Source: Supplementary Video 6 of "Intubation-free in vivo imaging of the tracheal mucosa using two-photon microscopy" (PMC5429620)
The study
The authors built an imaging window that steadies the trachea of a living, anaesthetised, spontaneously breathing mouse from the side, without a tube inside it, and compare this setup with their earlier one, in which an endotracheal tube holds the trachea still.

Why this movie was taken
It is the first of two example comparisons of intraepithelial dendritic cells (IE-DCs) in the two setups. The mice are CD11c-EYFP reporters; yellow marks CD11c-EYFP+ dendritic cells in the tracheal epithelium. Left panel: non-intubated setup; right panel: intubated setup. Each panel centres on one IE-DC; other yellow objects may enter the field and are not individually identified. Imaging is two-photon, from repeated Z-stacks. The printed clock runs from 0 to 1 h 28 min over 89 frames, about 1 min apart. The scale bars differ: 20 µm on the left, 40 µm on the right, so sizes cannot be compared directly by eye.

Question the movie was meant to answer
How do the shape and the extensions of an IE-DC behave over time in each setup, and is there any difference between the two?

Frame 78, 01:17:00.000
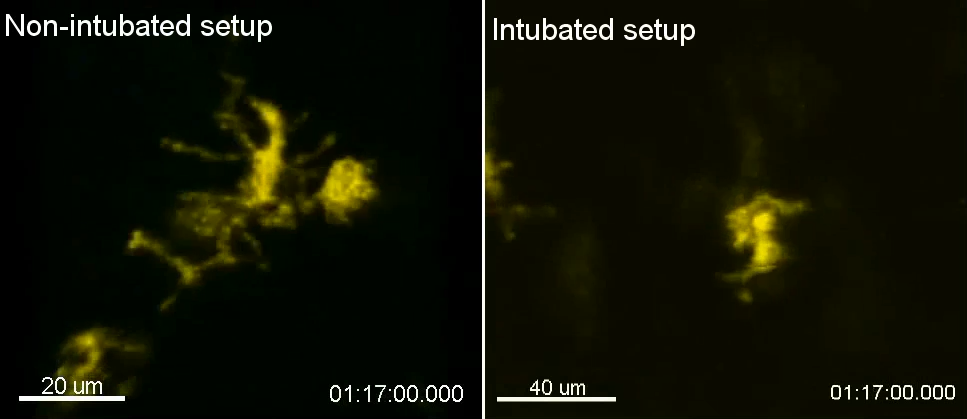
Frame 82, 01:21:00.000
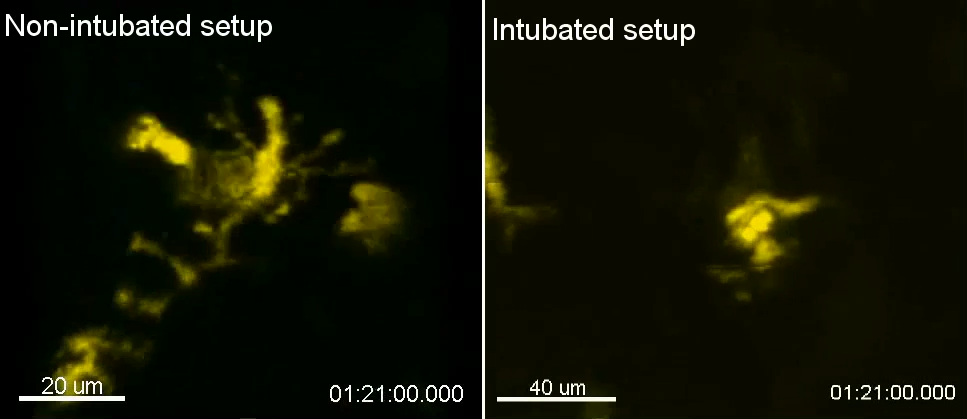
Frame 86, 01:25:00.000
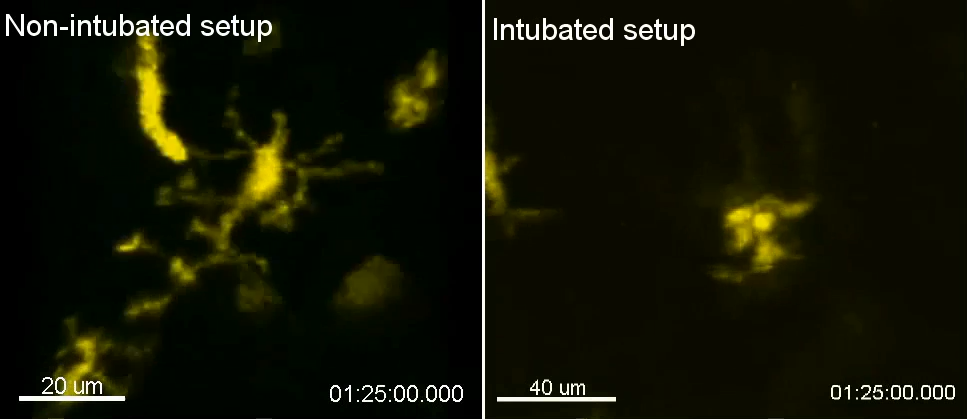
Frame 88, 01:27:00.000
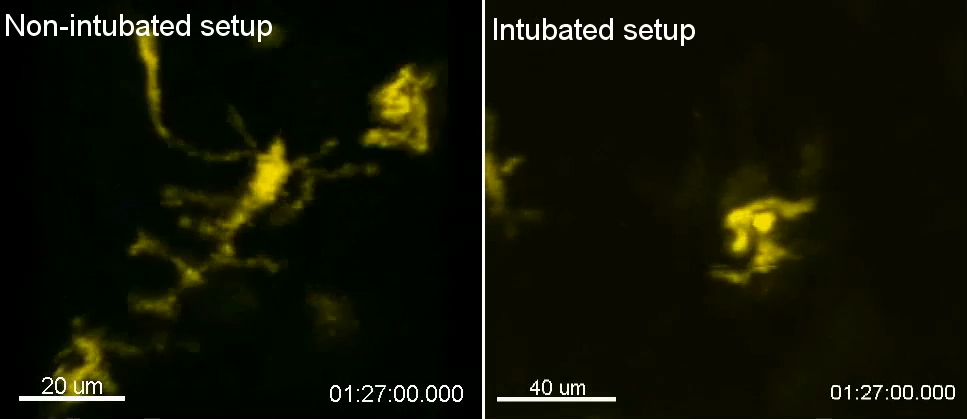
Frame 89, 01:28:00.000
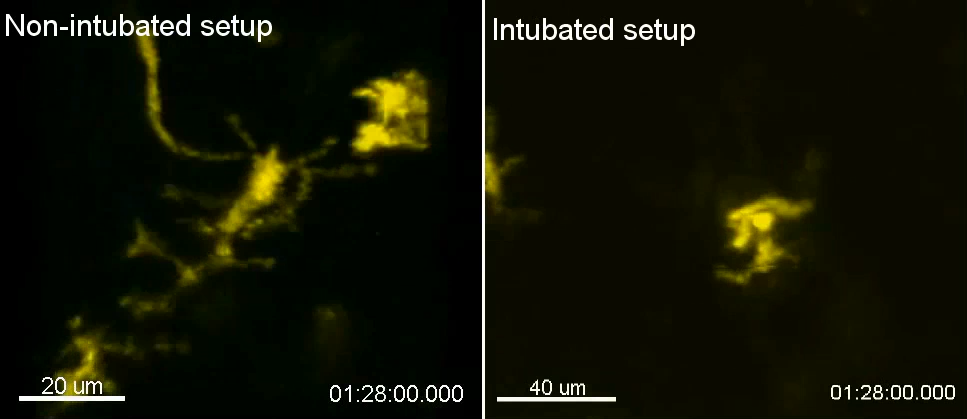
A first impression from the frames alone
A smooth thread is left running from the resident's dendrite along a departing cell's track. Seen: at 1:25 the rear of the thick elongated EYFP+ cell sits at the side dendrite's tip. At 1:27 and 1:28 almost all of the thick body is gone, and a smooth, curved thread continues without a visible gap into the side dendrite, which has lost its earlier knobbed end. Known: migrating leukocytes can leave trailing tethers, and myeloid cells can form thin intercellular tubes. Inference: it is probably the visitor's trailing process. A more interesting alternative is that the visitor adhered to the resident's dendrite and drew it out, since the thread appears within a minute or two, faster than most dendrite growth in this movie. Either would imply physical coupling between the two cells, perhaps with exchange of material.

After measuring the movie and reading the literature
The thread probably passes beneath the dendrite
A moving immune cell in the windpipe wall trails a long thin tail that looks joined to a resident dendritic cell's arm, but a side view of the same event shows the tail lying at a different depth in most frames, so the join is probably an effect of flattening depth, although a brief touch at the start cannot be excluded.

What cannot be tested comes first. Both cells carry the same colour and only projections are published, so membrane contact and exchange of material are out of reach. This is one event.

The thread itself is genuine. It appears as the visitor moves off and is present in 13 of 13 time points of the wider Video 4, frames 87-99. In plan it curves into the resident's side dendrite without a visible gap. The thick body has mostly crossed the crop's edge; in the wider view it stays at the thread's far end for the rest of the recording.

Whether thread and dendrite are joined depends on depth. Video 4, which shares this cell by its caption and matches best at zero lag in 3 of 4 frames, has a side view. Where thread and dendrite overlap, two layers with a trough between them are found in 11 of 11 frames from 89 to 99. On average in frames 93-98 they lie about 11-12 um apart, if depth is drawn at the lateral scale. In frames 91-98, 8 of 8 by eye, the thread passes the dendrite and ends separately. The dendrite's course moved at most about 0.6 um as the thread formed, which speaks against it being drawn out.

Some measurements go the other way. The first two thread frames are weaker: frame 87 passes the depth test only at the thread's end, and frame 88 fails it. Four later frames also fail at one neighbouring column, x=287, though they pass at the overlap. The dendrite layer dips towards the thread, deeper unrelated cells add peaks, and frame 88 shows no brightness step at the junction. A short touch in frames 87-88 is therefore not excluded; I give real contact about 14%.

I conclude, at about 80%, that this is the trailing process of a migrating EYFP+ cell lying below the dendrite, with the join made by projection. Two other cells in the same recording trailed tails, one of them well away from this resident. No join was seen in the sampled frames of Videos 5 and 7, but those were not searched exhaustively. Why the tail forms is untested.

The nearest work I opened shows that migrating dendritic cells must retract such processes or become entangled. Nanotubes between separating myeloid cells are also described. In the passages and figures I read, the source paper does not mention the thread. What remains is a single in vivo example of a lingering tail, of low interest.

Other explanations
(a) Real contact, adhesion or nanotube, perhaps brief in frames 87-88 (about 14%). For: frame 88 fails the depth test; the curve is smooth there; the dendrite appears to end at the thread for about 10 min. Against: two layers and a separate lower end later.
(b) Visitor drew out the resident's dendrite (about 3%). For: the thread appears within 1-2 min. Against: the dendrite barely moved, already reached about this far before, and the thread ends separately.
(c) New resident process along the track (about 2%). Against: continuity with the visitor's body and its depth.
(d) Decoding, drift or display artefact making the thread itself (about 1%). Against: 13 of 13 time points and two renderings.

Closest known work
Nearest opened: PMC7265309 (passages). Same: migrating dendritic cells have rear and side processes that must retract or the cell entangles. Different: in vitro, with perturbations. What is left as new here: one unperturbed in vivo example of a tail lasting at least about 11 min; no new mechanism.
PMC5788888 (passages): myeloid nanotubes, including formation when touching cells separate; cites corneal nanotubes (PMC3392179, tried, unavailable). Here the depth data speak against a join in most frames.
PMC4366375 (passages): tracheal DC dendrites extend and retract over minutes; no thread in the passages read.
PMC7053491 (passages): IE-DC contacts with CD11b+ phagocytes in inflamed airway, cap-like rather than threads.
PMC12456409 (abstract only): DC rear contraction needs galectin-9.

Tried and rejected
A deep vertical limb in XZ first looked like the thread plunging; it matches a separate dim cell in plan. YZ was too crowded. Automatic end-tracking merged neighbours. Dendrite shortening was dropped. My first statement that the gap is clear throughout frames 87-90 was too strong: frame 88 fails. That only the upper layer exists at x=299 holds for the mean of frames 93-98, not in every frame.

